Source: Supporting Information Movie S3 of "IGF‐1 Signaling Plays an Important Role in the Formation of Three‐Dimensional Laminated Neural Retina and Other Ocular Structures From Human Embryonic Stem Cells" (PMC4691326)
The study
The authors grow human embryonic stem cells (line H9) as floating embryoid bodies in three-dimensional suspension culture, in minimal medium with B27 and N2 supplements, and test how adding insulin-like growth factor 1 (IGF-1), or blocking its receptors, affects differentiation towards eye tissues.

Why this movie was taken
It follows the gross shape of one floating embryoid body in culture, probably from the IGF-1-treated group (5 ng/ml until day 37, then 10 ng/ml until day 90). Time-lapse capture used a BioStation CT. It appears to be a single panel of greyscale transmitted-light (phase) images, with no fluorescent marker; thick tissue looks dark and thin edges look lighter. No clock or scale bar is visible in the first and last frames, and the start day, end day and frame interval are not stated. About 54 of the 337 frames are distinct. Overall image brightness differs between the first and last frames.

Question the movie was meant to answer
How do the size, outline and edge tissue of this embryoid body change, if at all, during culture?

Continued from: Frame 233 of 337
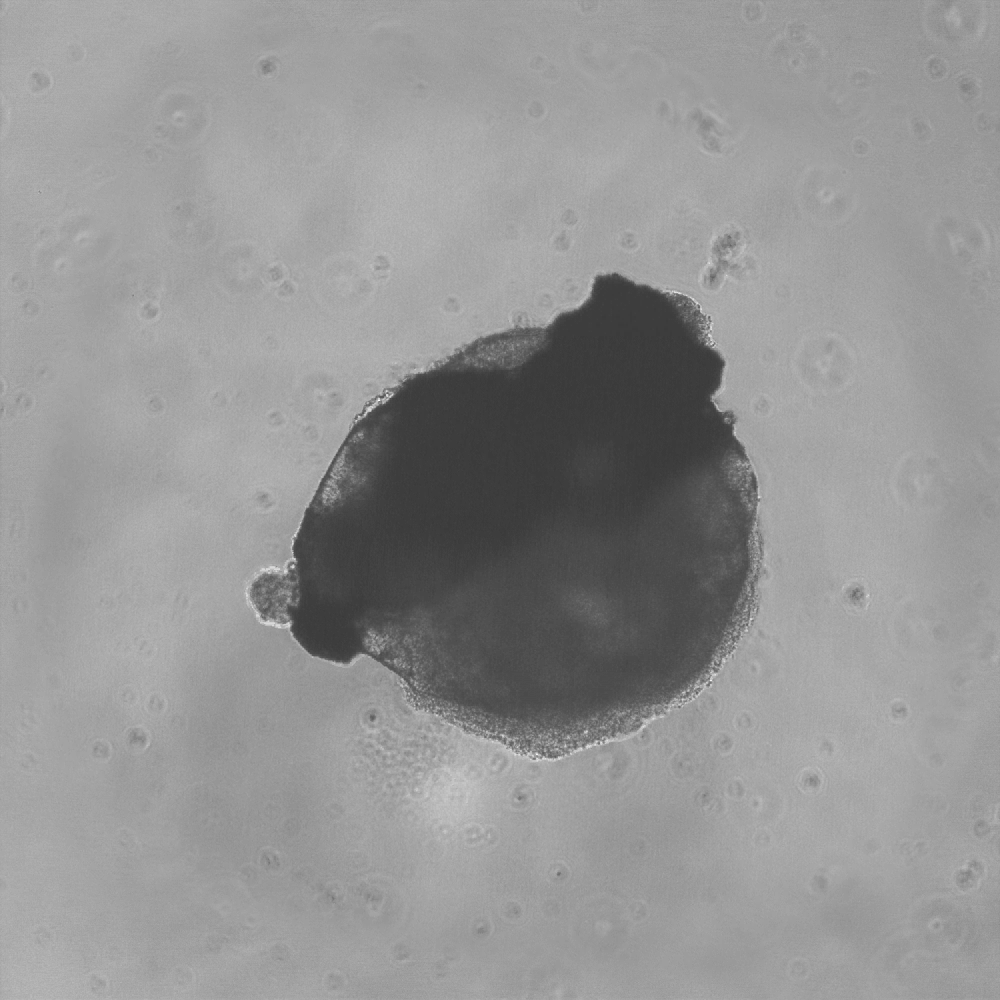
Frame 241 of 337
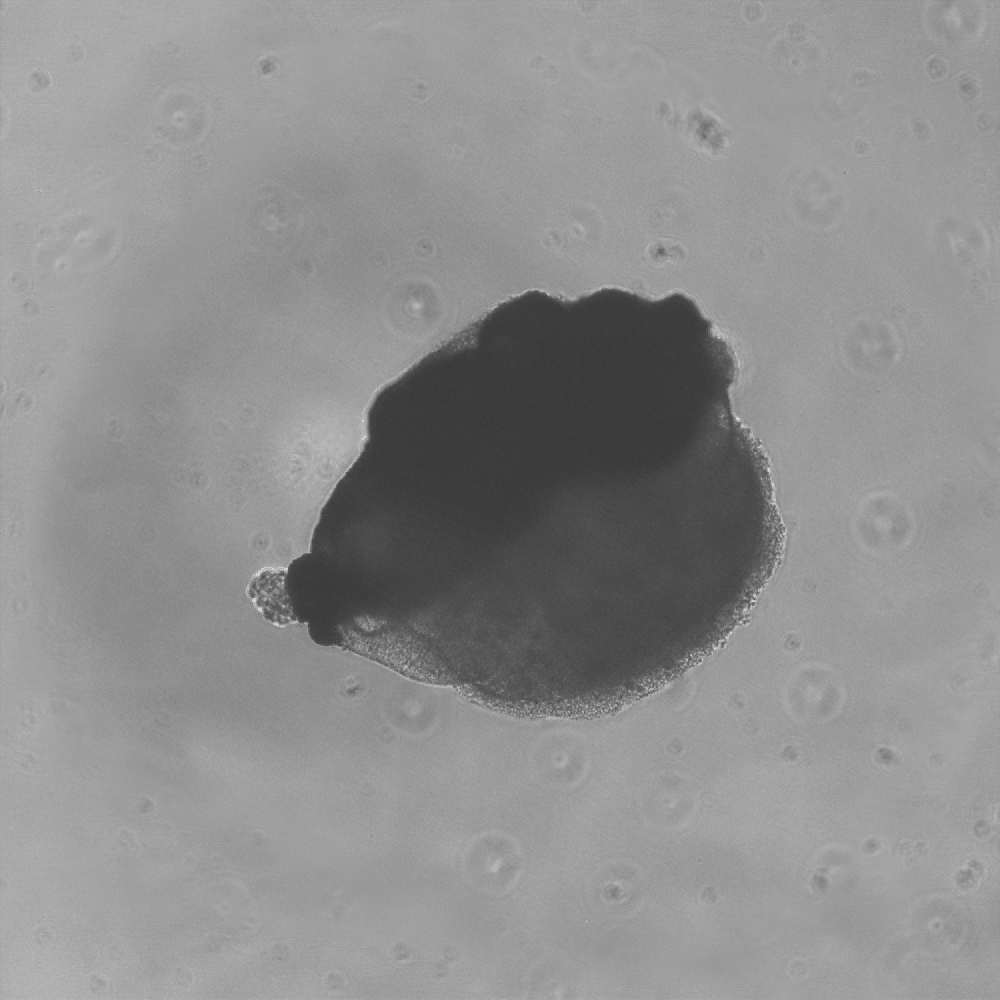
The embryoid body rolls once more, back to the three-lobed side seen at frame 201. The return of the same row of dense lobes supports stable, separately bulging domains rather than new budding. The lens-shaped pocket narrows to a small wedge and the flank pocket leaves the profile; both are probably turned out of view, as happened before. The body's projected area drops by about 4% in this step but equals that at frame 201 within 1%, so the drop is a change of side, not shrinkage. Compared with frame 201 the vesicle reaches further on one side and less far on another, so a small difference in tilt remains, and growth over this stretch is too slow to detect.

The vesicle's granular coat and the tip clump of rounded cells stay attached, again showing some adhesion. The cobbled patch beyond the vesicle is gone, so its cells were probably loose, settled beneath the body and then dispersed. Most free cells lose their places, and fewer remain, as at earlier rolls, so handling or a medium change is likely. Near the tip, a smooth, thin border without the coat encloses translucent granular tissue, so the coat covers only part of the vesicle.

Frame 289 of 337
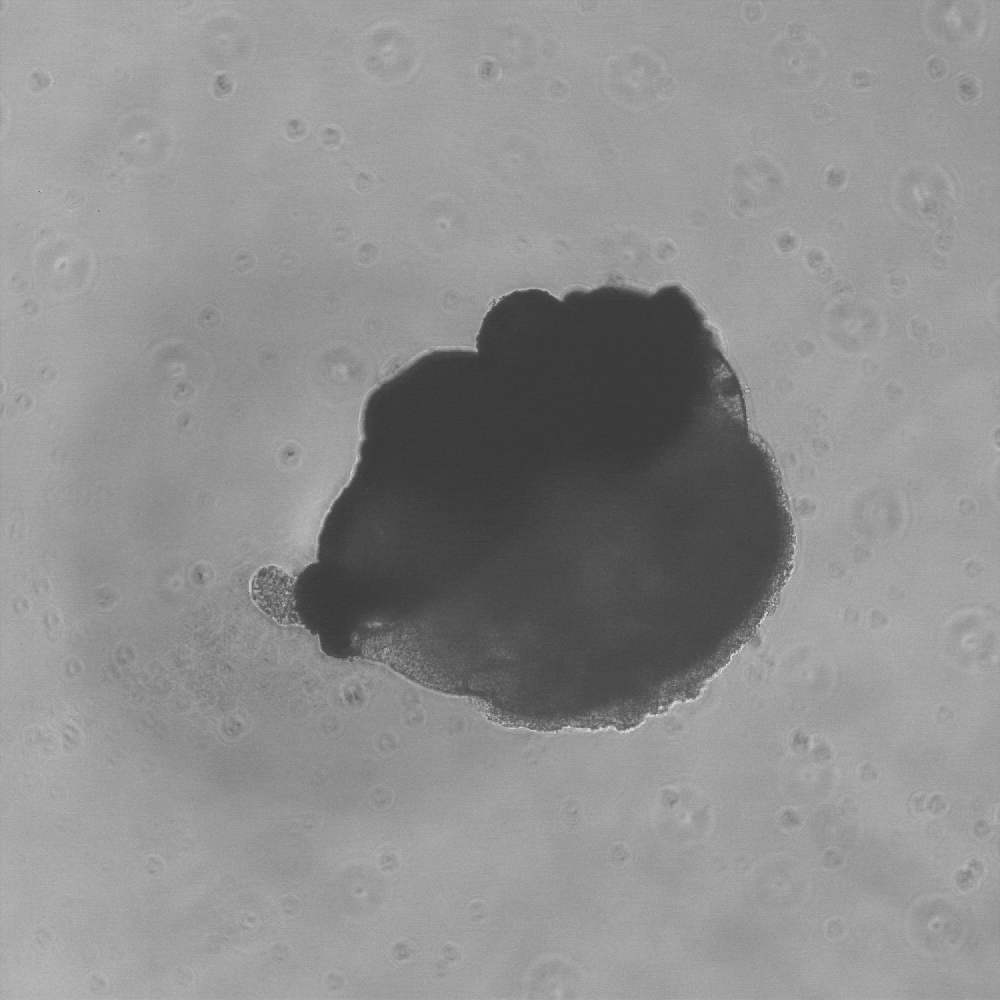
The embryoid body holds much the same side throughout this interval and still grows slowly: its projected area rises in small steps by about 6–7%, mostly at the vesicle, while the dense lobes hardly change. Continued fluid secretion or wall proliferation could produce this. A thin, taut wall where the end lobe meets the vesicle, at first slightly hollow, bows outward step by step, and strands or dense tissue become visible beneath it late in the interval. Gradual fluid accumulation under an epithelium would fit, although a slow turn could also bring this pocket into profile.

The wedge between the other lobes mostly vanishes in the first step, leaving a sharp notch, so a small rotation probably hid it. The vesicle's granular coat narrows along the flank nearest the new pocket, perhaps because cells detach, compact or turn out of view.

Loose cells twice collect beside the body. An out-of-focus, cobbled patch forms along the flank of the dense tissue and is gone midway, when many free cells are rearranged, probably by handling; another then builds up beside the tip. Repeated accumulation after clearing is consistent with continued shedding. The tip clump stays attached and becomes smoother and more elongated, probably a cohesive tissue bud or cell aggregate rather than simple debris.

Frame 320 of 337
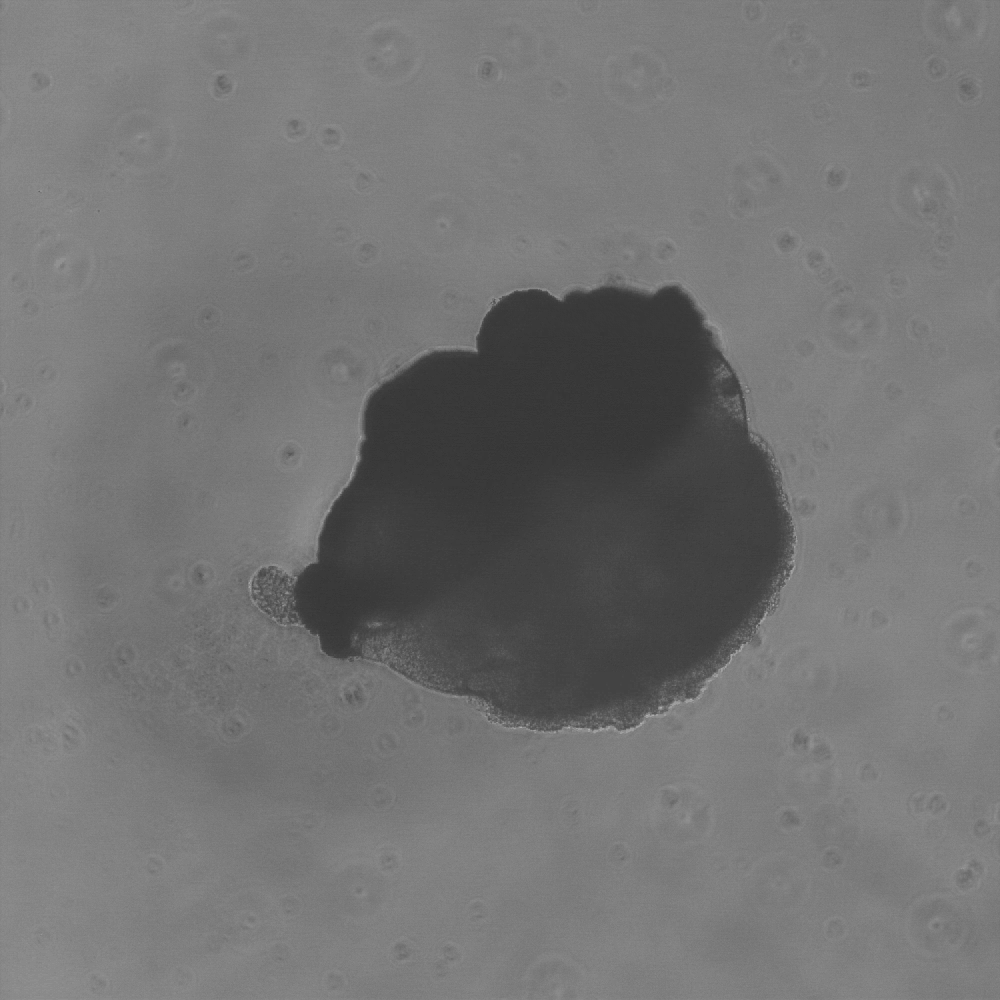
The embryoid body shows no biological change here. Every lobe, the taut pocket beside the vesicle, the granular coat and the tip clump keep exactly the same outline, and even the free cells stay in place. Loose cells would normally drift at least slightly; this is one recorded image, held and then faded. The dimming affects medium and tissue alike, so the vesicle's lost translucency does not mean its wall thickened or its cells multiplied. The stillness is likewise no evidence that growth or shedding has stopped.

The body's last recorded state is therefore the one already described: dense, separately bulging lobes, a large vesicle partly coated with rounded cells, and a small pocket still held under a smooth wall. Because the body repeatedly rolled back to the same two sides, earlier frames can be compared like for like, and they support real but slowing expansion, strongest at the vesicle. Neither tissue identity nor an IGF-1 effect can be read from this body alone.

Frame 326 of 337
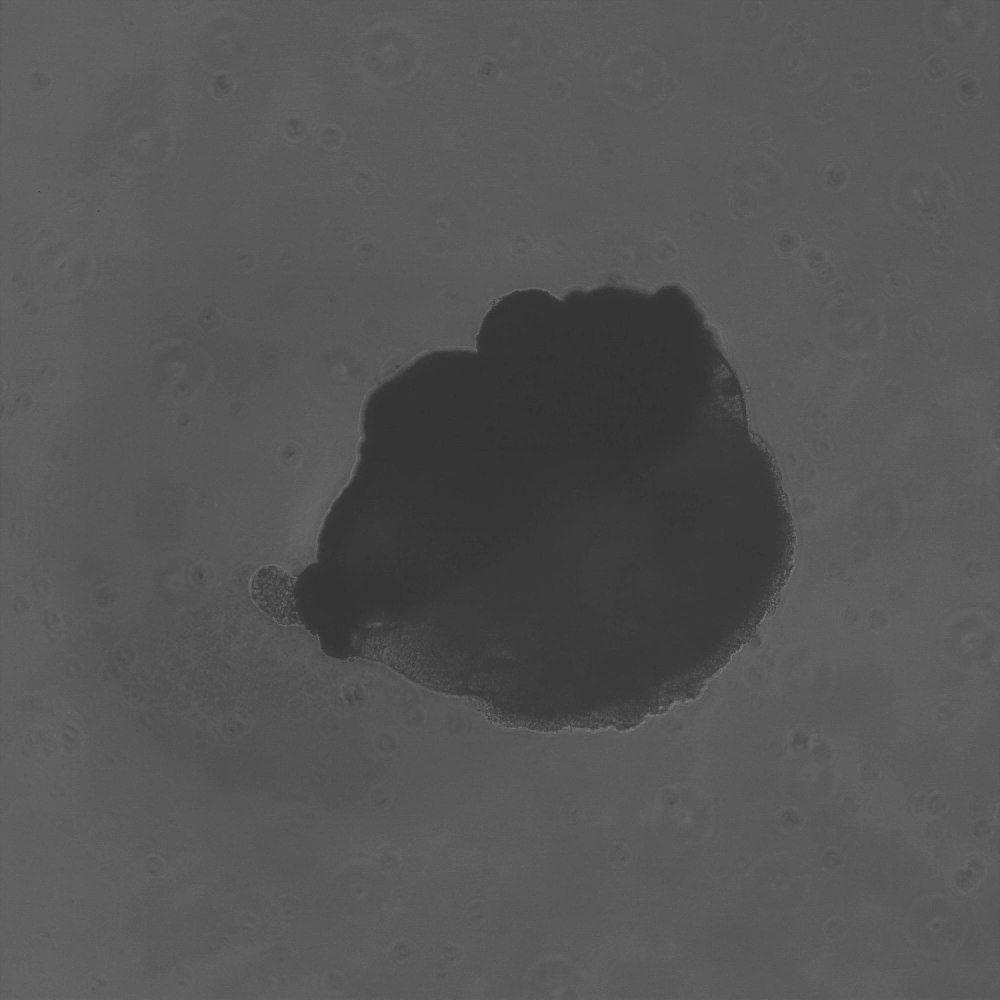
The embryoid body shows no further biological change: its lobes, taut side pocket, granular coat and tip clump keep the same outlines, and the free cells and the out-of-focus patch near the tip stay exactly in place. The picture only dims, smoothly and everywhere at once, which supports the earlier reading of one held image during a fade. The fading of the vesicle's lighter area into the dense core, and of many free cells into the medium, is therefore lost contrast, not wall thickening, cell clearance or death.

These frames neither extend nor weaken the case for regional growth at the vesicle, and they cannot tell us whether fluid secretion, proliferation or shedding had slowed by the end of filming.

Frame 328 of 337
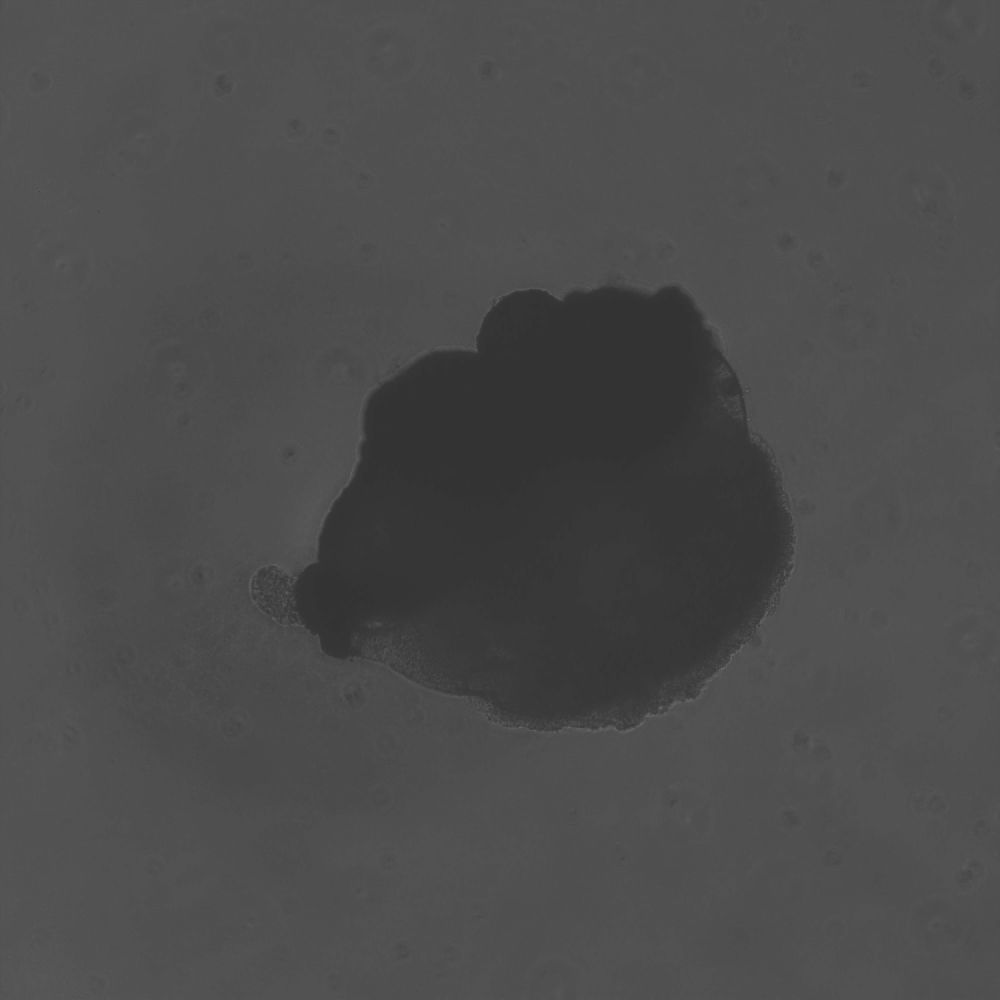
The embryoid body shows no biological change: its lobes, taut side pocket, partial granular coat and tip clump keep the same outlines, and the free cells that can still be seen hold their places. The even dimming continues, as expected if one recorded image is being faded out. The fainter free cells and the out-of-focus patch near the tip are therefore losing contrast, rather than being cleared, dying or dispersing.

The features that stay readable longest are the thin wall over the side pocket and the cobbled edge of the coat, because sharp tissue borders scatter and refract light strongly. Their persistence says nothing new about how firmly those cells are attached. The case for regional growth at the vesicle still rests on the earlier, moving part of the record, and these frames cannot show whether secretion, division or shedding continued.

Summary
Cells in an embryoid body organize themselves: epithelia can seal off fluid-filled spaces, while division adds tissue and poorly attached cells are lost. In frame 1, the body has two dense lobes, a ragged end and a small translucent bulge, probably a vesicle. By frame 49 the ragged end has shed rounded cells and the vesicle is about 60% deeper and two and a half times as large in outline. It enlarges strongly by frame 129, when dividing walls and an outer coat of rounded cells are visible, partly across a recording gap or rotation at frame 65. The coat thickens by frame 177 while growth slows. The body rolls back and forth between two sides, one seen at frames 129–177 and 209–233, the other at 97–121, 185–201 and 241–289, so pockets and lobes come and go from view. Slow growth continues to frame 289, when a taut pocket has bowed outward. The last frames hold and fade one image. Fluid secretion and proliferation probably drove the expansion, but neither was measured. Elapsed time is unknown, so no rate per hour can be given.

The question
The movie answers partly. The embryoid body becomes larger: its projected area grows about 2.3-fold between frames 1 and 289, counting the ragged end that is shed, with most of the gain before frame 129. Comparing matching sides shows that the growth is real and slows: about 20% from frame 89 to 129, 10% from 129 to 177, and 2% from 177 to 209; on the other side, 17% from 121 to 185, under 1% from 201 to 241, and 6–7% from 241 to 289. Its outline changes from an elongated, two-lobed body with a ragged end to a broader body dominated by the vesicle. Its edge gains a partial granular coat (frames 81–177), a cleft dome and flank pocket (from about frame 129) and a side pocket (frames 241–289). Projected area is not volume. Two companion movies, with treatment unlabelled, show different courses: one body grows roughly 1.7-fold and levels off, and the other first expands and then shrinks as its thin edge sheets retract. Without a labelled control or markers, neither tissue identity nor an IGF-1 effect can be read.

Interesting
Growth is uneven: the vesicle expands many-fold, while the dense lobes roughly double in projected area by frame 177 and then hardly change. The vesicle wall could be a fluid-transporting epithelium, perhaps neural or non-neural. I am fairly confident of the unevenness, but not of the cause. Blocking Na⁺/K⁺-ATPase or NKCC1, EdU labelling, and sections stained for ZO-1, PAX6, VSX2 and keratins would test this.

Rounded cells coat only part of the vesicle and survive several rolls, while other loose cells collect beside the body and are cleared at the rolls. The coat cells could be extruded, dividing or trapped; their attachment is likely, their origin uncertain. Labelling some cells and following them in light-sheet movies, with cleaved caspase-3 and phospho-histone H3 staining, would distinguish these.

The tip clump stays attached from about frame 65 and becomes smoother by frame 289. Surviving cells may have compacted into a cohesive bud, although rotation could contribute; my confidence is low to moderate. Cadherin and viability staining, or dissecting and regrowing the clump, would show whether it is living, organized tissue.

